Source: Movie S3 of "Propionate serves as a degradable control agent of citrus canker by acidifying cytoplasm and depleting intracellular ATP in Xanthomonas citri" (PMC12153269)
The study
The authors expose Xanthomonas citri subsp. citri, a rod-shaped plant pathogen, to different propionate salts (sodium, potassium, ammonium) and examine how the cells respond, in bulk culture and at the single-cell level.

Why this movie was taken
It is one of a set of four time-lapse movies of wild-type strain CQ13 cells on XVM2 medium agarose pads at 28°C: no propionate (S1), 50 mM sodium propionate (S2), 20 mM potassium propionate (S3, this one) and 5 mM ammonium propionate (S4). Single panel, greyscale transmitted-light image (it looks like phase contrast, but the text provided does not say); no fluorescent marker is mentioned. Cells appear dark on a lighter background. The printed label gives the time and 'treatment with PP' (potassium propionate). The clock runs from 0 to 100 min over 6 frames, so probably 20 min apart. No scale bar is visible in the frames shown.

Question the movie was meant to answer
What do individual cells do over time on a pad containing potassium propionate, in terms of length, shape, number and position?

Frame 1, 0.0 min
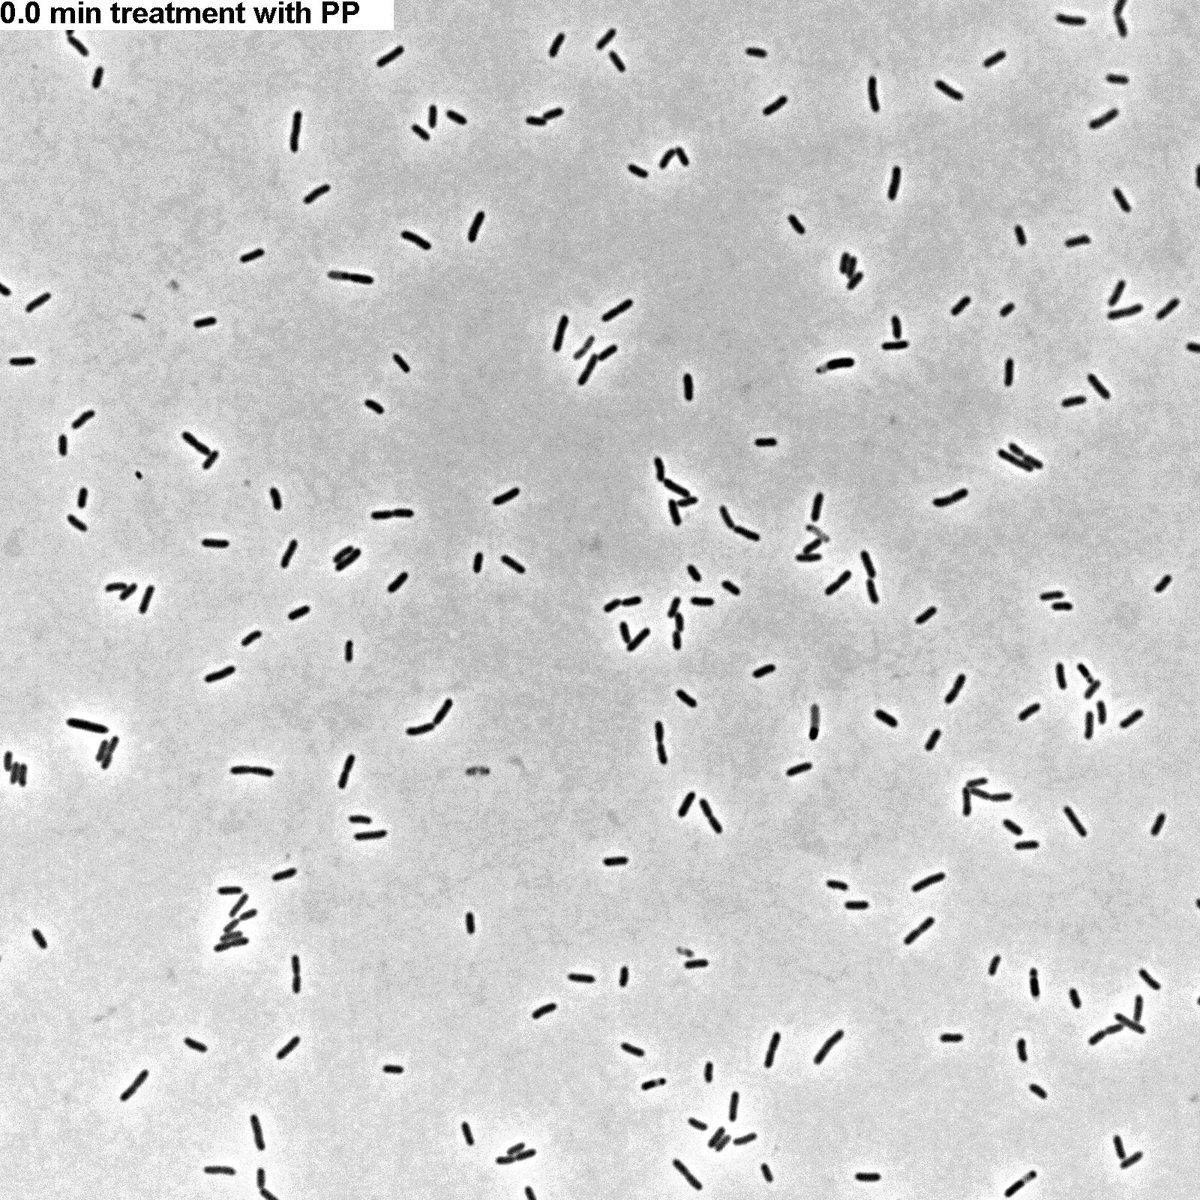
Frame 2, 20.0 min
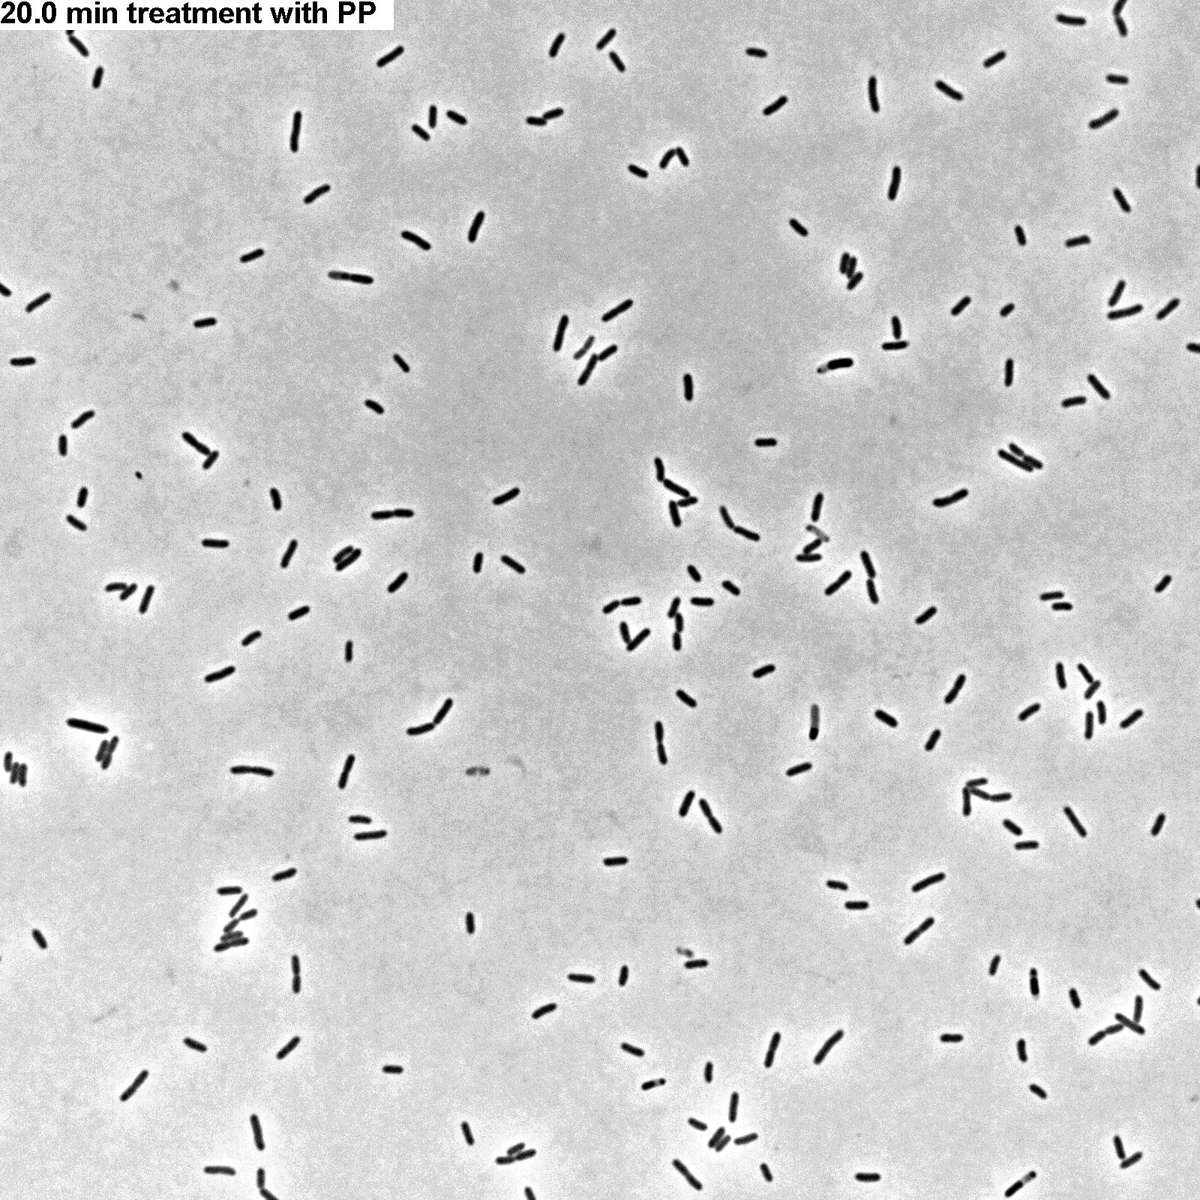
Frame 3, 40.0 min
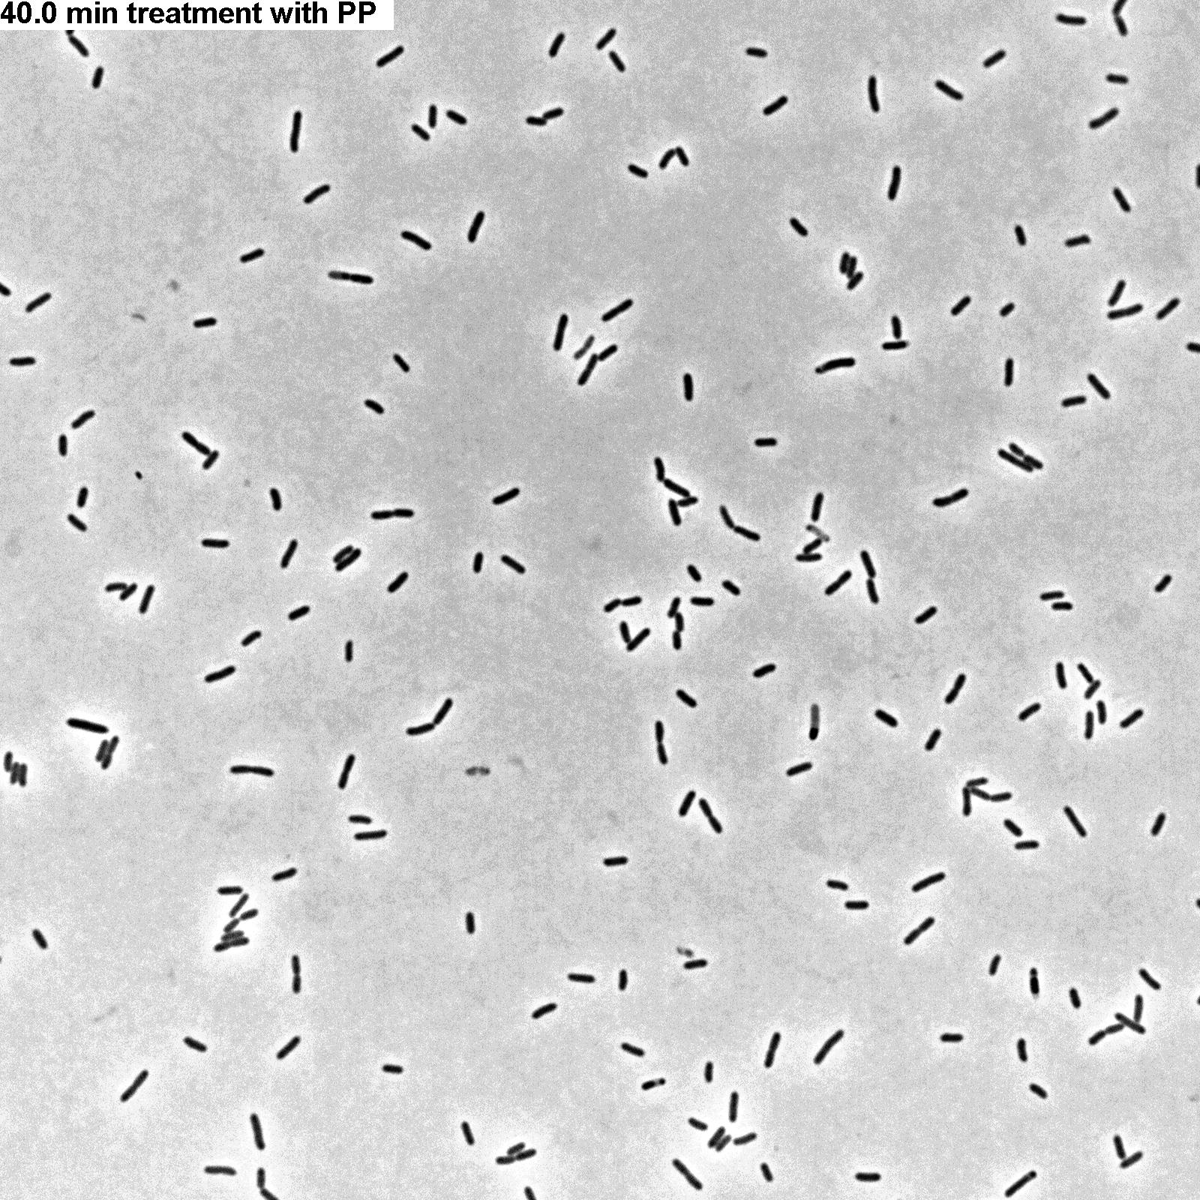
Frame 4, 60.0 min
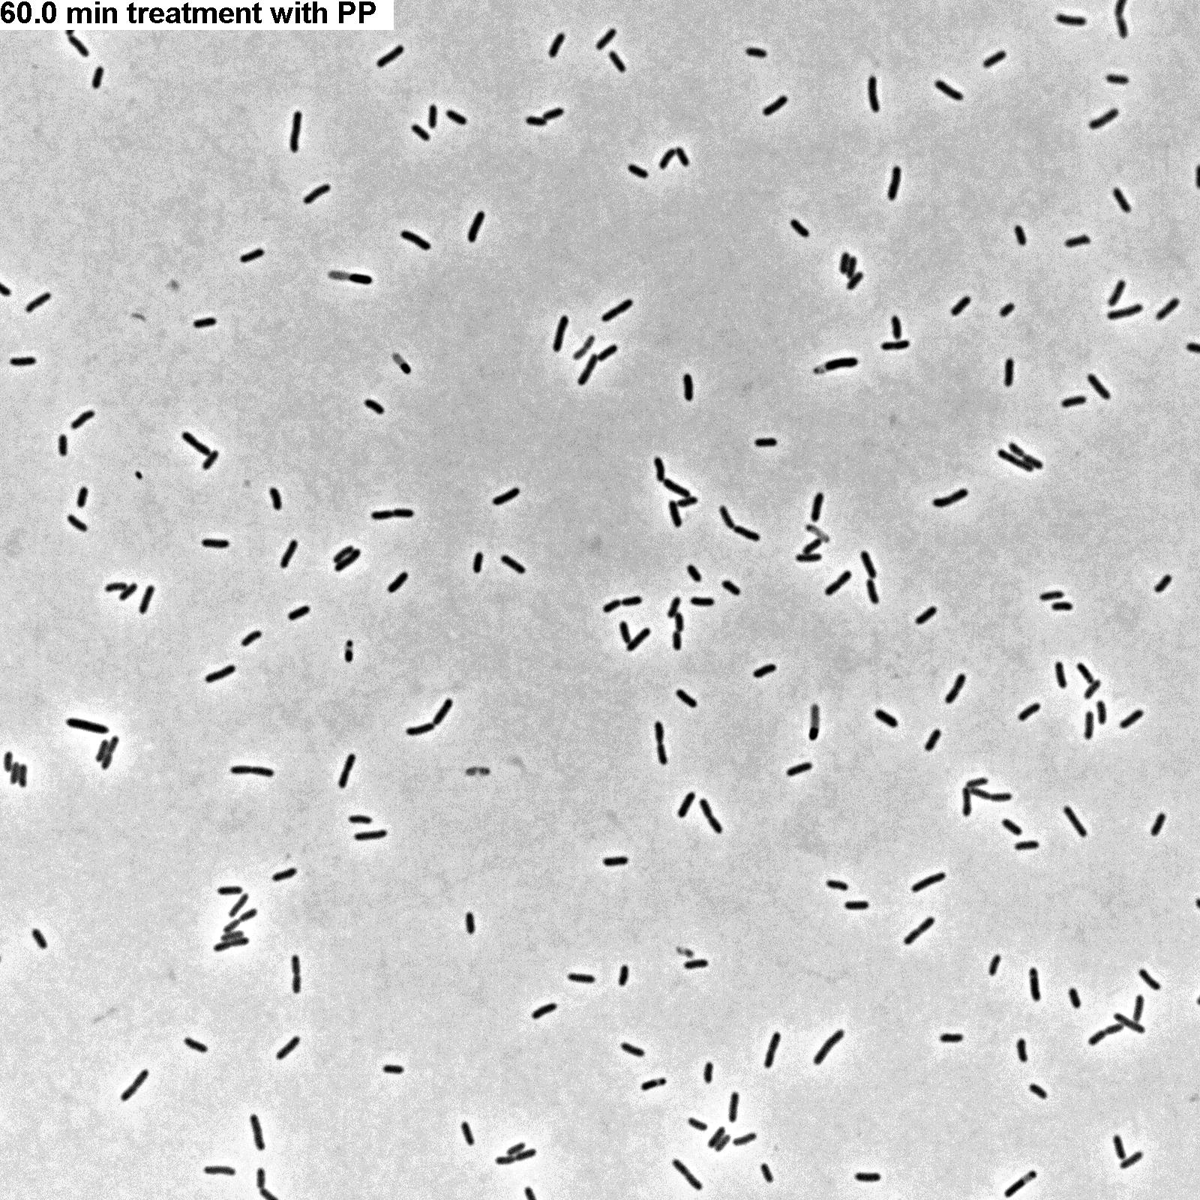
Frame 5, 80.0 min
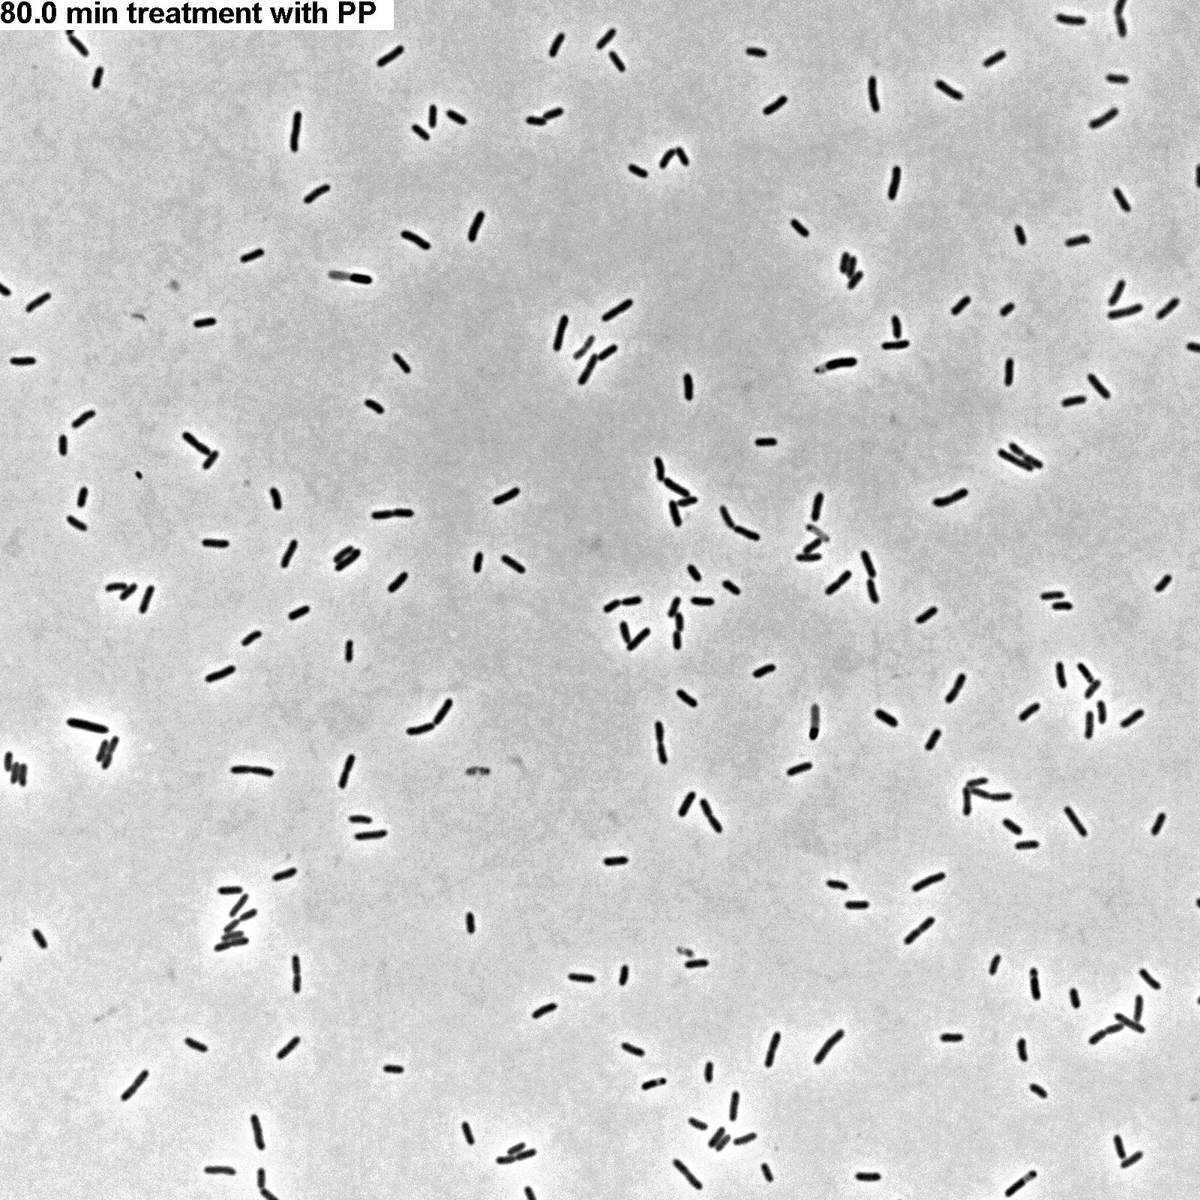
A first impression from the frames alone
One half of a constricted pair fades up to the junction while its partner darkens, then the dense region crosses back over the constriction. Seen: one half is slightly paler at 0 to 40 min, clearly faded at 60 and 80 min with the partner denser, and partly dense again past the junction at 100 min. Inference: the halves probably still share cytoplasm, so contents withdrew through an open constriction and partly returned. If so, stalled division leaves the daughters connected and they can exchange volume. The alternative is a sealed daughter that leaks and partly recovers on its own.

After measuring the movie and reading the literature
Dense cell contents leave one half, partly return
In one long canker bacterium on propionate, the dense contents of one half withdrew to a pale mid-cell notch and later spread slightly back past it; a few other cells in the propionate movies also paled and refilled, so this looks like the cell body shrinking reversibly inside its wall, and whether two daughter cells are really exchanging contents is untested.

What cannot be settled: the movie has no membrane or cytoplasm label, so exchange between daughters is not tested. Two of my checks weaken it.

What is seen, in one cell of one movie: the field under potassium propionate hardly changes over 100 min. The long rod at (350, 277) starts with a part-pale left half, a dense band, a pale notch and a dense right half. At 60 and 80 min the band is gone and the dense edge sits at the notch. At 100 min the edge lies 3-4 px further left and the notch has disappeared. The move holds over 27 measurement choices, with non-overlapping ranges. The far left does not recover, and the return is near optical resolution.

Comparison cells: two lone cells in this movie pale or gap only at 60 min and are then whole. One cell in the ammonium movie is half pale, whole, then half pale again. In the sodium movie one pole refills, and another rod's mid-cell notch widens over 60 min then closes completely. These are a handful among 175-192 objects per movie. Paling is therefore sometimes reversible, and resembles plasmolysis, the cytoplasm leaving and refilling its wall.

What speaks against the first reader's reading: the sodium rod shows that a pinched, pale notch can be a temporary gap, so this 'pair' may be one undivided cell. Of 16 notched long objects here, only this one has a fading half. The right half shows no measurable volume gain, its far end even moves inward, and clipping prevents a mass balance. In favour, notches between equally black flanks usually stay visible, so loss of the notch suggests continuous contents. I give 60% to one shared cytoplasm but 30% to an open division constriction between daughters.

Cause is untested. Nothing similar was recognised in the untreated movie, but painted test cells were found there only 29-60% of the time, so absence is not established, and there is no other-salt control.

Source paper: the matching figure, 1G, shows another crop of dark rods; Figs 4, 5, 8 and S4 contain no such imaging. The nearest opened paper describes the same appearance in antibiotic-treated E. coli, dye-verified as plasmolysis and called irreversible; osmotic polar retraction with recovery is also known. What remains is spontaneous refilling in a few Xanthomonas cells, and one front passing a notch. A membrane dye, photobleaching of one half and unsaturated, faster imaging would decide.

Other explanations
1. Sealed daughters; left one loses density and then re-condenses against its own septum (about 25%). For: front at the notch in frames 4-5; most notches permanent. Against: frame 6 has no notch, while notches stay visible between equally black flanks (grey ≤3) in, e.g., main (392,513), S2 (1037,301), S4 (102,288), so saturation alone does not usually hide one. Not excluded: a septum thinner than resolution.
2. Intact right protoplast bulges through a weak or failed septum into a dead left compartment (about 15%). For: far left never recovers; dense piece lengthens. Against: other half-pale cells refill completely.
3. Focus, tilt or display (about 5%). For: two other gapped cells, (822,368) and (1024,1179), both close at 40 min only, so a frame-wide contribution to small gaps cannot be excluded. Against: a whole half-cell pales at 60 min while the field is stable.
4. CAUSE, untested: propionate acidification or ATP loss, added salt, pad drying, overnight inoculum. No matching non-propionate salt movie. Ammonium salt is 5 mM in the legend, 2.5 mM in the Methods.

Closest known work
NEAREST: PMC8055701 (passages opened). E. coli under aminoglycosides or fluoroquinolones: parts turn phase-light while the rest darkens; dyes show plasmolysis; called irreversible, with about 10% of condensed ciprofloxacin-treated cells briefly reversed by hypo-osmotic shock. Same: appearance. Left as new: spontaneous refilling in a few Xanthomonas cells on propionate, and one front passing a notch. Not shown here: membrane position, viability.
PMC3325977 (passages opened): E. coli hyperosmotic shock; inner membrane leaves the wall mainly at poles; initial recovery phase 15-20 min. Differs: imposed, population-wide shock.
Abstract only: PMC8386018 (static tip plasmolysis in E. coli mutants); PMC8418109 (osmotic shock and constriction rate); PMC5607218 (Caulobacter ftsE chains with failed inner membrane fusion).
No Xanthomonas report in one targeted search; the search covers open PMC titles and abstracts only.

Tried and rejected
- Mass balance by integrated darkness: fell 12%; rejected as a balance because greys clip near black.
- 'Narrowing' of the pale half near the front: also in the lone cell, so not a deeper constriction.
- First change detector: many edge hits. Stricter one: 4 candidates of 177 objects in main, 4 of 192 in S2, 1 of 175 in S4; 124 in the growing control, movement-driven, unusable.
- Per-frame half-pale detector with painted half-pale cells as positive controls: sensitivity main 76-81%, S2 98%, S4 93-94%, control only 60%, 53%, 29%. It also misses the real pair in frames 2, 4, 5. Control gave 0 hits in frames 1-5 and 3 in frame 6, none half-pale by eye. With events this rare, zero in the control does NOT show that propionate is needed; my earlier contrast with S1 is withdrawn.
- First notch survey (5 notches of 22) was too strict; replaced by 16 of 29 long objects in main, 5 of 27 in S2, 7 of 23 in S4. Of those 28, one, S2 (508,851), lost its notch outright; for the pair this list still gives 33 in frame 6 because it measures the pale left plateau, so the pair was read from its own profile.
- Persistent half-pale objects (814,715) and S2 (1011,1114) do not change; not counted.

